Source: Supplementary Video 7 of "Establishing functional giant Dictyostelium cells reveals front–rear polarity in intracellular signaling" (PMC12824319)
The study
The authors enlarge living Dictyostelium discoideum amoebae by partly blocking cytokinesis (10 µM blebbistatin plus shaking culture), giving multinucleated giant cells, and film signalling inside single cells after starvation, when cells relay cAMP to one another.

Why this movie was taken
It belongs to a set (Videos 4-7) on cells receiving repeated spontaneous cAMP signals, with no pipette described for this set. The cell expresses Flamindo2-RFP: Flamindo2 fluorescence falls when cAMP rises, and the red protein does not respond to cAMP, so the RFP/Flamindo2 ratio corrects for probe amount and cell shape. Left: pseudocoloured signal inside the cell, probably this ratio; no colour key is printed, so which colours mean high cAMP is unsure. Right: outlines of the same cell accumulated over time, apparently purple/blue for early and red for late. The clock runs from 0 to 500 s over 101 frames, so about 5 s per frame. Scale bar 20 µm. Whether Videos 4-7 show one cell is unsure.

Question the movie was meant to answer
Where and when does cAMP change within the cell, and how does this relate to the movement of its outline?

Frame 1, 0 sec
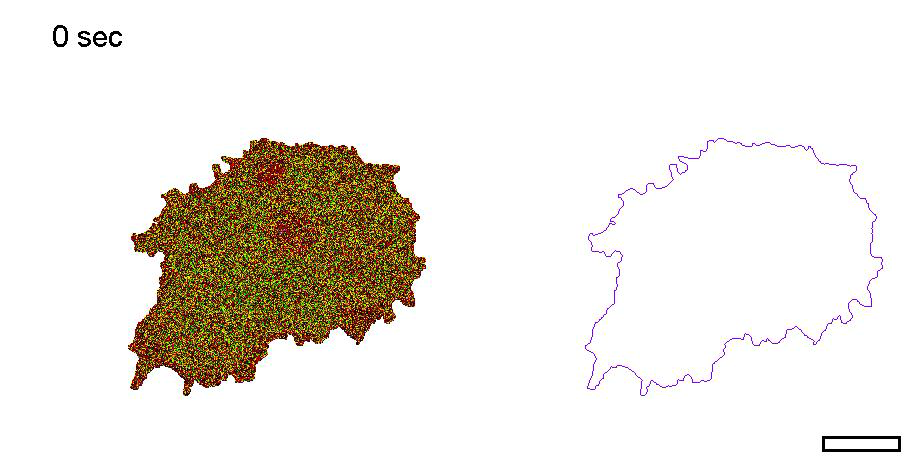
This is a single starved Dictyostelium amoeba that kept growing without dividing, because blebbistatin weakened the myosin II needed for cytokinesis. It is about 75 µm across, several times the width of a normal cell, with many nuclei probably sharing one cytoplasm. From other work, extracellular cAMP binds the receptor cAR1, whose G protein signalling drives Ras, PI3K and actin assembly and, through CRAC and TORC2, activates the adenylyl cyclase ACA. New cAMP is partly secreted to relay the signal and partly acts inside on PKA, until RegA degrades it and the receptors adapt, which gives pulses about every six minutes (PMC10865387). How fast cytosolic cAMP would even out across a cell this large is uncertain: reported diffusion rates in animal cells run from about 5 to several hundred µm²/s (PMC4726171), so a local source could stay visible for seconds to minutes.

At this moment the cell shows no cAMP front or end-to-end gradient: the Flamindo2-based signal is grainy but broadly even. It is probably between pulses, though one frame without a colour key cannot distinguish resting from uniformly raised cAMP. Two rounded patches and the thin margin differ slightly, perhaps from nuclei, vacuoles or weak signal rather than cAMP. Short projections stud most of the edge without one dominant pseudopod, so the cell has no clear front yet.

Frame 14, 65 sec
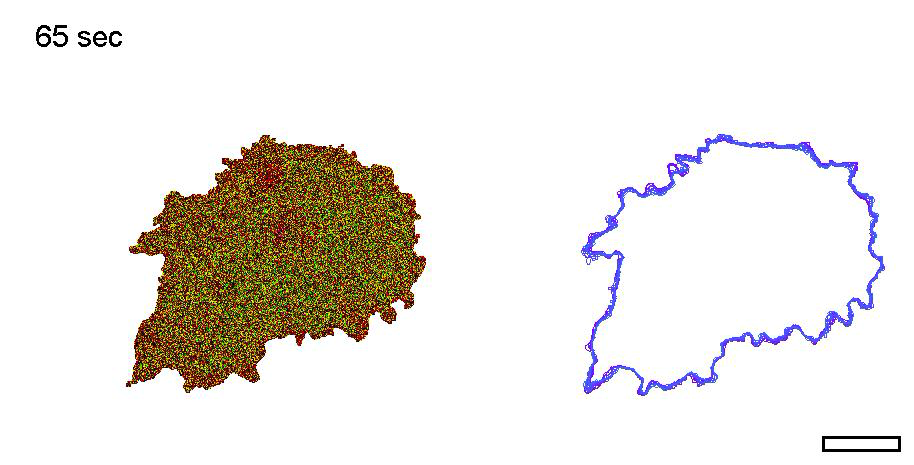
The cell stays in a quiet state for this minute: cytosolic cAMP neither rises nor spreads as a wave, and the Flamindo2-based signal stays broadly even, changing no more than its grain. In other work a relay pulse usually rises and falls within a few minutes, so this steadiness favours a resting baseline, with ACA synthesis and RegA breakdown probably in balance. A uniform plateau is not fully excluded.

The upper rounded patch persists, and the central one weakens and strengthens without moving away. Free cAMP should leave a spot a few micrometres wide within seconds, so these patches more likely mark nuclei, vacuoles or regions of low probe signal.

The cell body does not travel. Its outlines pile up within a narrow band, while small projections extend, narrow or retract, most visibly at the lower-left corner and the left-hand protrusion. Actin is probably turning over locally, with no dominant front, so this edge activity needs no visible cAMP change.

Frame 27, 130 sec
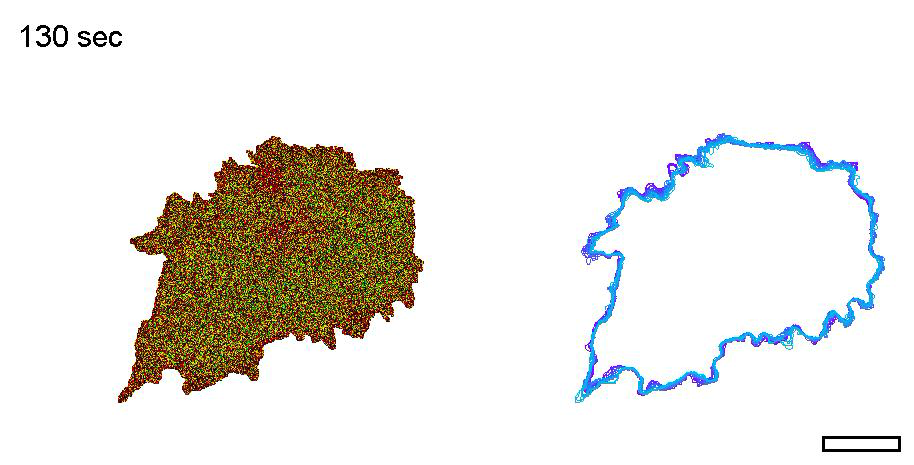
The cell is still between pulses. Through 130 s, cytosolic cAMP shows no rise, front or lasting gradient, and the Flamindo2-based signal varies no more than its grain. A raised plateau this long would outlast a typical relay pulse, so a resting baseline is now more likely: ACA is probably weakly active, with RegA removing what it makes.

The central patch goes on varying in strength in the same place, while the upper patch stays throughout. Free cAMP could not easily stay confined like this without a continuing local source, so a fixed structure or locally poor probe signal remains the better explanation.

At its lower-left corner the cell gradually pushes a pointed projection about 5 µm outward, while the upper-left edge draws in by about 2 µm. Actin assembly probably drives the extension, but the body does not follow, so this is local exploration rather than polarised migration.

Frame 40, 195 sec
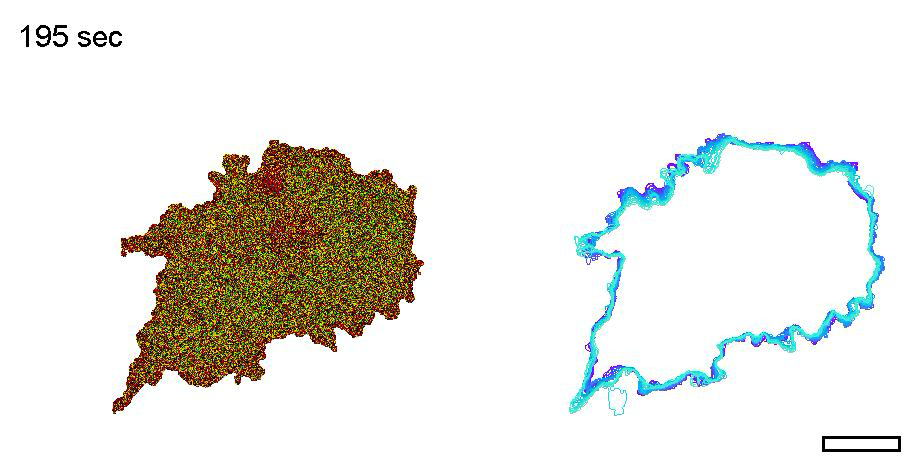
The cell remains between pulses: cytosolic cAMP shows no rise or front through 195 s, and both patches keep their places, so they still look like fixed structures rather than local cAMP. In other work early relay pulses often come about every six minutes, so over three quiet minutes is compatible with a normal interval.

The edge is becoming more active without that signal. The cell lengthens its lower-left projection and left-hand protrusion by roughly 3 µm each, while the upper-left shoulder and upper-right margin draw inward. Beside the upper patch, a lobe rounds up as a notch deepens next to it. Actin probably drives the extensions; membrane tension or residual myosin II contraction could pull the margins in. These movements remain scattered, so the cell has no single front.

A piece beside the lower-left corner, almost separate from the body, appears at 160 s and is gone by 165 s. It is probably a thin projection whose link was too faint to outline, rather than shed cytoplasm.

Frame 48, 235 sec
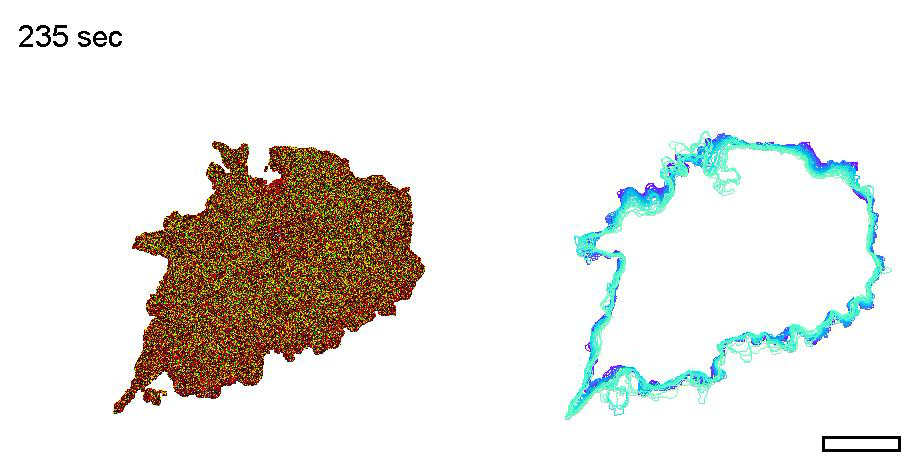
The quiet phase is ending: cytosolic cAMP is probably starting to rise, from the cell's lower-left corner and lower side. Through 215 s the ratio signal matches baseline, and at 220 s no region yet stands clear of the grain. By 225 s the lower-left corner and lower margin have shifted; by 230-235 s the shift is largest at the lower-left corner, already strong along the right margin, and weaker in the centre and upper side. A rise fits the long resting baseline, perhaps from ACA responding to extracellular cAMP arriving along the lower side, with diffusion helping it spread. Without a colour key the sign remains inferred, and later frames must show that the change lasts.

The edge moves slightly before the signal. The cell's lower margin is already about 1 µm out by 215-220 s and reaches 2-3 µm on average, up to about 5 µm locally, by 235 s. The left-hand protrusion shortens by roughly 3 µm after 195 s, and a lobe beside the upper patch briefly stretches upward. In other work F-actin peaks about 12 s after a cAMP stimulus (PMC3795335), so one receptor input could move the edge before its cAMP product becomes visible; earlier edge activity makes this lead suggestive only.

The outline breaks into the upper patch at 215 s, supporting a thin or probe-poor region. The lower-left piece appears again at 210 and 235 s, suggesting a faint link.

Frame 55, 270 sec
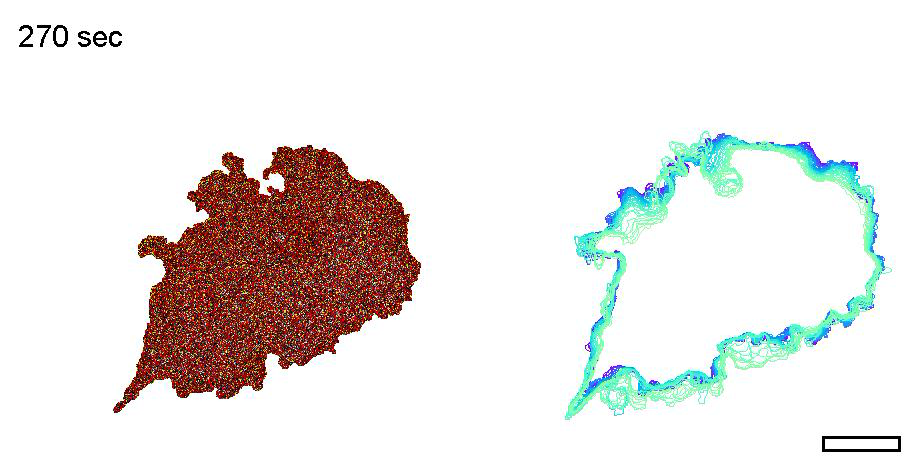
The cell is now in a cAMP pulse, which climbs across the cytoplasm from the lower side to the upper side. The Flamindo2-based shift has grown for about 50 s, so it is no flicker, though its sign is still inferred. The lower-left cytoplasm and the right margin reach half of the change at about 230-240 s, the centre at about 243-245 s and the top, upper-left and upper-right regions at about 245-250 s; by 260-270 s the signal is nearly even. The front therefore takes 10-15 s to cross the cell, at roughly 4 µm/s. ACA was probably activated earlier along the lower side, perhaps by an extracellular wave, but internal diffusion could carry part of this spread, since reported cAMP diffusion rates differ widely (PMC4726171). The upper patch blends in once its surroundings shift, which fits a fixed, probe-poor region.

The cell also polarises during the rise. It advances its lower margin to about 4-5 µm beyond its resting line by 250 s while the upper-left and upper-right edges draw in, continuing a slower inward drift that began earlier. The advance then stops, and the footprint falls from about 3270 µm² at 250 s to 3070 µm² at 270 s. In other work, cells polarise as a cAMP wave rises, then round up and stop at its top (PMC6478855). Actin assembly probably drives the advance and residual myosin II could shrink the cell, but the outline also depends on a probe that dims as cAMP rises.

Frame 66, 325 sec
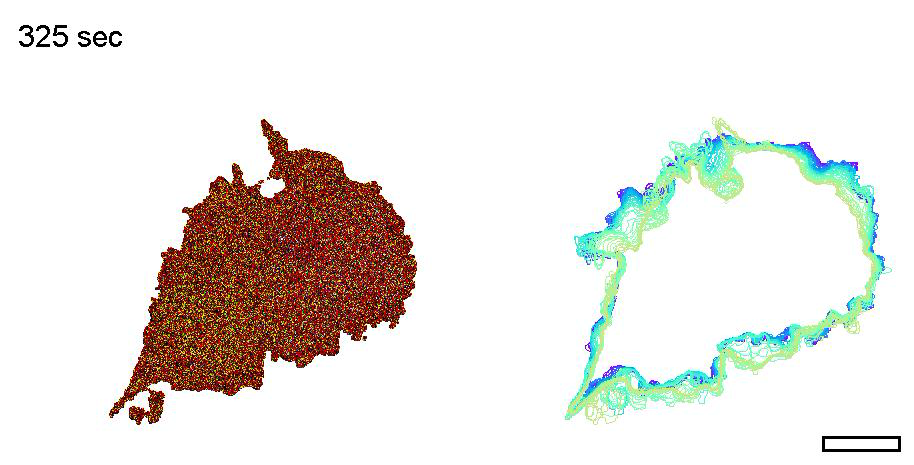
The cAMP pulse is passing its peak and is beginning to decline on the lower-left side. The Flamindo2-based shift deepens until about 280-310 s and is nearly even across the cell. It eases in the lower-left cytoplasm by 315-320 s, and by 325 s the left and lower cytoplasm has lost roughly 40% of its rise while the right margin stays near its peak. The rise and start of recovery span about 95 s, within the few minutes expected of a relay pulse. Falling ACA activity after receptor adaptation, together with RegA breakdown, probably begins to win earlier on the lower-left. Arrival time alone does not explain this, because the right margin rose almost as early as the lower-left; locally stronger RegA activity, or a longer-lasting stimulus on the right, could do so.

The polarisation I described does not become migration: the cell's lower margin stays out but stops advancing while cAMP is high. The footprint settles near 3000 µm², about 8% below its 250 s maximum. The left-hand protrusion withdraws while the notch above it fills in, and a thin projection about 5 µm long appears at the top by 295 s, away from the earlier front. Edge activity is therefore scattered again, and high internal cAMP alone does not sustain the advance.

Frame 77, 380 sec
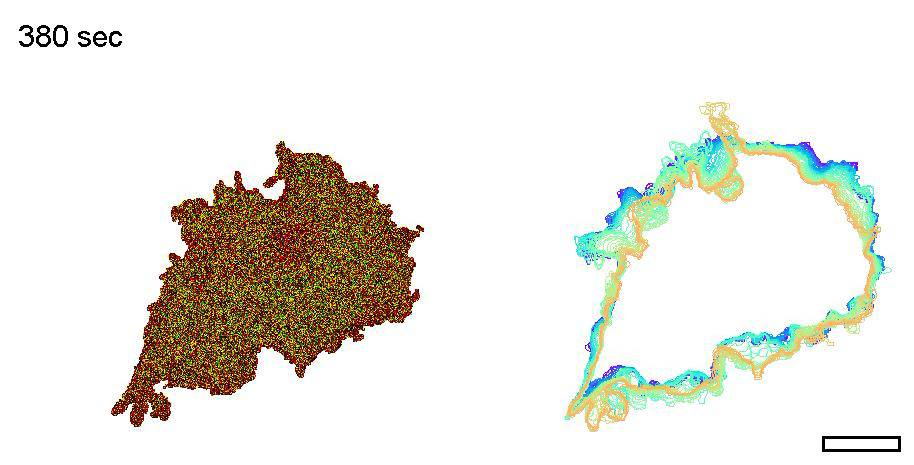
The cell is clearing its cAMP pulse, and the recovery sweeps from the lower-left across to the right. The lower-left, lower and central cytoplasm is halfway back by about 328-332 s, the upper-left and upper-right by about 338-345 s, and the right margin only by about 350 s, reaching a comparable level at 360-370 s. Recovery then slows, and about a quarter of the rise remains at 370-375 s. This direction differs from the rise, which climbed from lower to upper side and reached the right margin early, so a single passing wave with one fixed response time does not explain both. Uneven ACA adaptation, uneven RegA activity or a longer external stimulus on the right remain possible.

A central patch stands out because it recovers about 25 s after its surroundings. It may be a probe-poor structure, but slower local clearance of cAMP is not excluded.

As cAMP falls, the cell extends its thin top projection by at least 4 µm at 335 s, where it seems to meet the limit of the recorded field, and shortens it by a similar amount by 360-365 s. It is missing from the outline at 380 s although present at 375 s, so its faint neck may have dropped out. The cell grows fingers at the lower-left, now visibly joined to the body, plus a small lower-margin spike and an upper-left lobe. Scattered projections during the falling phase are also described in normal-sized cells (PMC6478855). Actin assembly is probably scattered, and no lasting front forms.

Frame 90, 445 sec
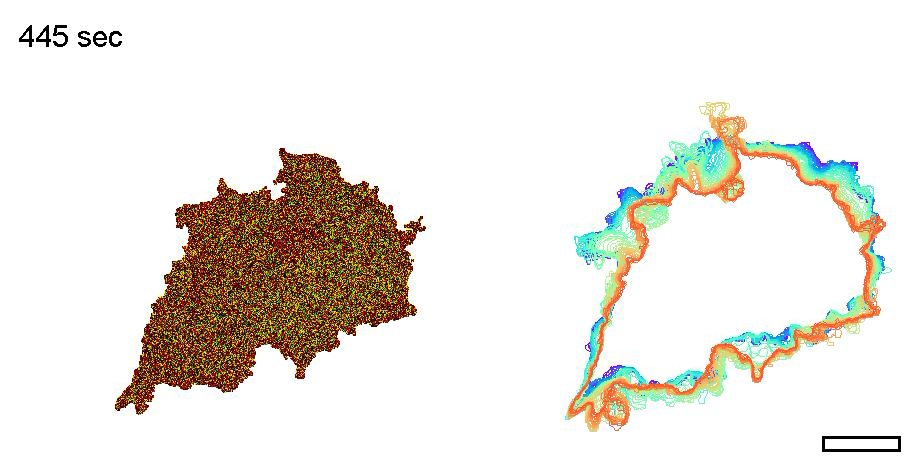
The cell does not settle back to its resting signal after the pulse. From 395 to 440 s the Flamindo2-based signal holds at about a quarter of the pulse height above its resting level, and by 445 s it is edging slightly further from rest. The left and upper regions stay furthest from baseline, while the lower-middle and lower-right are closest, so the left-right difference is present throughout rather than only at the end. RegA has probably removed most of the new cAMP, but either a residue persists or the ratio's own baseline has shifted, for example if Flamindo2 and the red protein bleach unequally. The signal touches its resting level across the whole cell at 385 s and jumps past its later level at 390 s. Such a cell-wide reversal within 5 s is more likely a recording effect than cAMP turnover.

The central patch stays in the middle of the cell, again fitting a lasting structure.

The top projection is outlined again at 385-415 s, missing at 420-425 s, and back once at 430 s as a blob on a thin neck, so its disappearances partly reflect faint signal. By 435-445 s only a stub remains, and real retraction is possible but not certain.

The cell still makes only local projections. Its lower spike persists and a slender projection grows at the right margin. The lower-left fingers are still long at 440 s but missing at 445 s, too brief to call retraction. The footprint shrinks further, to just over 2800 µm². Actin probably continues turning over without a common front.

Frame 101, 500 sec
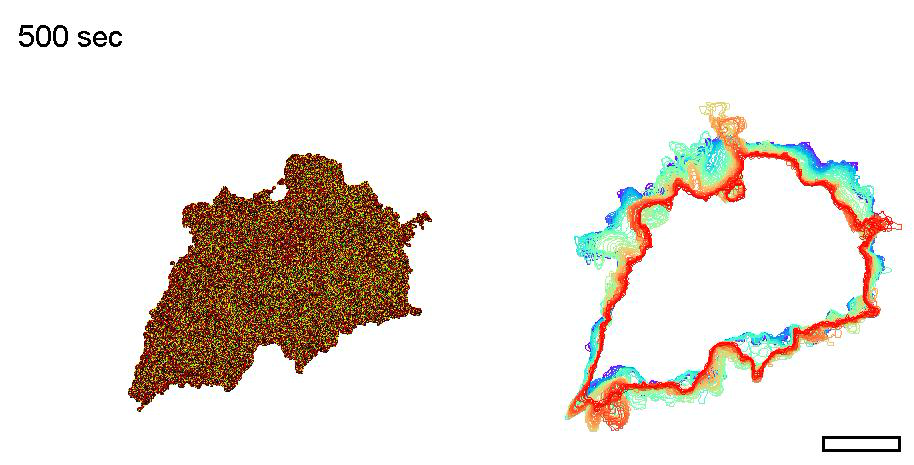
The cell's Flamindo2-based signal keeps creeping away from its resting level instead of returning to it: it stands at about a third of the pulse height at 450 s and about 40% at 500 s. The creep is gradual and cell-wide, with no front, unlike the pulse, which rose fully within about a minute. It could mean slowly returning cAMP, with ACA regaining activity over RegA, but unequal bleaching of the two proteins or dim signal in a contracting cell would look similar; the first 215 s showed no such drift. With pulses about six minutes apart in other work (PMC10865387), a next one would fall after this recording ends, so one pulse cannot give this cell's rhythm.

The cell draws its lower-left corner in by about 4-5 µm between 455 and 490 s and loses the fingers there, while the lower spike persists. The right-hand projection drops out at 490 s and is back at 495 s, again suggesting a faint link. The top projection never returns, which now favours real retraction. The footprint ends near 2730 µm², about 16% below its starting size, so the cell is contracting, thickening or losing attached margin.

Overall, cAMP rose from the lower-left and lower side to the upper side, and recovered from the lower-left to the right. Lower-margin advance began about 5-10 s before a visible cAMP change and stopped before the peak, so a shared receptor input remains likelier than cAMP directly driving movement.

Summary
A starved Dictyostelium cell detects extracellular cAMP through receptors that, from other work, stimulate both actin assembly and adenylyl cyclase ACA, while RegA breaks down internal cAMP. This giant cell shows one probable cAMP pulse. From 0 to 215 s it rests, with no cAMP rise or internal wave, yet it keeps extending and retracting small projections. At about 225 s cAMP begins to rise in the lower-left corner and lower margin, with the right margin following by 230 s, and climbs to the upper side within 10-15 s. The signal is nearly even by 260-270 s and peaks at about 280-310 s. Recovery starts in the lower-left at 315-320 s, is halfway there at about 330 s, and reaches halfway at the right margin only at about 350 s. It stays incomplete: about a quarter of the change remains at 395-440 s, and the signal then creeps to about 40% by 500 s. The cell advances its lower margin by about 4-5 µm between 215 and 250 s, then stops; its footprint falls by about 8% by 300 s and ends 16% below its starting size. Scattered projections continue, the cell does not migrate, and no distinct second pulse appears.

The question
The movie answers this partly. It locates the pulse well: cAMP changes first along the lower-left and lower side (225-235 s), becomes nearly cell-wide (260-270 s), and recovers from the lower-left to the right (315-370 s). A passing extracellular wave could start the rise, but it is not imaged, the two directions differ, and the sign of the cAMP change is inferred without a colour key. The link to movement is weaker. Lower-margin advance begins about 5-10 s before the visible rise and ends before its peak. Upper-edge retraction is already under way before the pulse and continues after it. Cells in other work polarise on the rising phase and stop at the top of a wave (PMC6478855), which this cell resembles. One pulse in one cell cannot show whether cAMP drives movement or both follow the same receptor input.

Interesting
First, rise and recovery follow different axes. The rise runs from lower to upper side at roughly 4 µm/s, with the right margin almost as early as the lower-left, whereas recovery lags by about 20 s on the right. Companion recordings of a similar-looking giant cell also clear from the left first. Uneven RegA, uneven ACA adaptation or a longer external stimulus on the right could explain this. Confidence is moderate. Test it with an extracellular cAMP sensor, opposed pipette stimuli and RegA-null giant cells.

Second, the signal does not return to rest and drifts away from it after 395 s, although it was flat for the 215 s before the pulse. This may be incomplete or renewed cAMP, or unequal bleaching of the two proteins in a contracting cell. Confidence in the drift is high, in its cause low. Test it with longer recordings and a cAMP-insensitive Flamindo2 control.

Third, the footprint shrinks from the rising phase onward: the lower-left margin gives back its whole advance by about 475-500 s, but the lower-middle margin keeps most of its own. The cell may have thickened or partly detached, with residual myosin II pulling inward; dimmer probe signal could exaggerate the early part. Confidence is moderate. Test it with three-dimensional, adhesion and myosin II imaging.

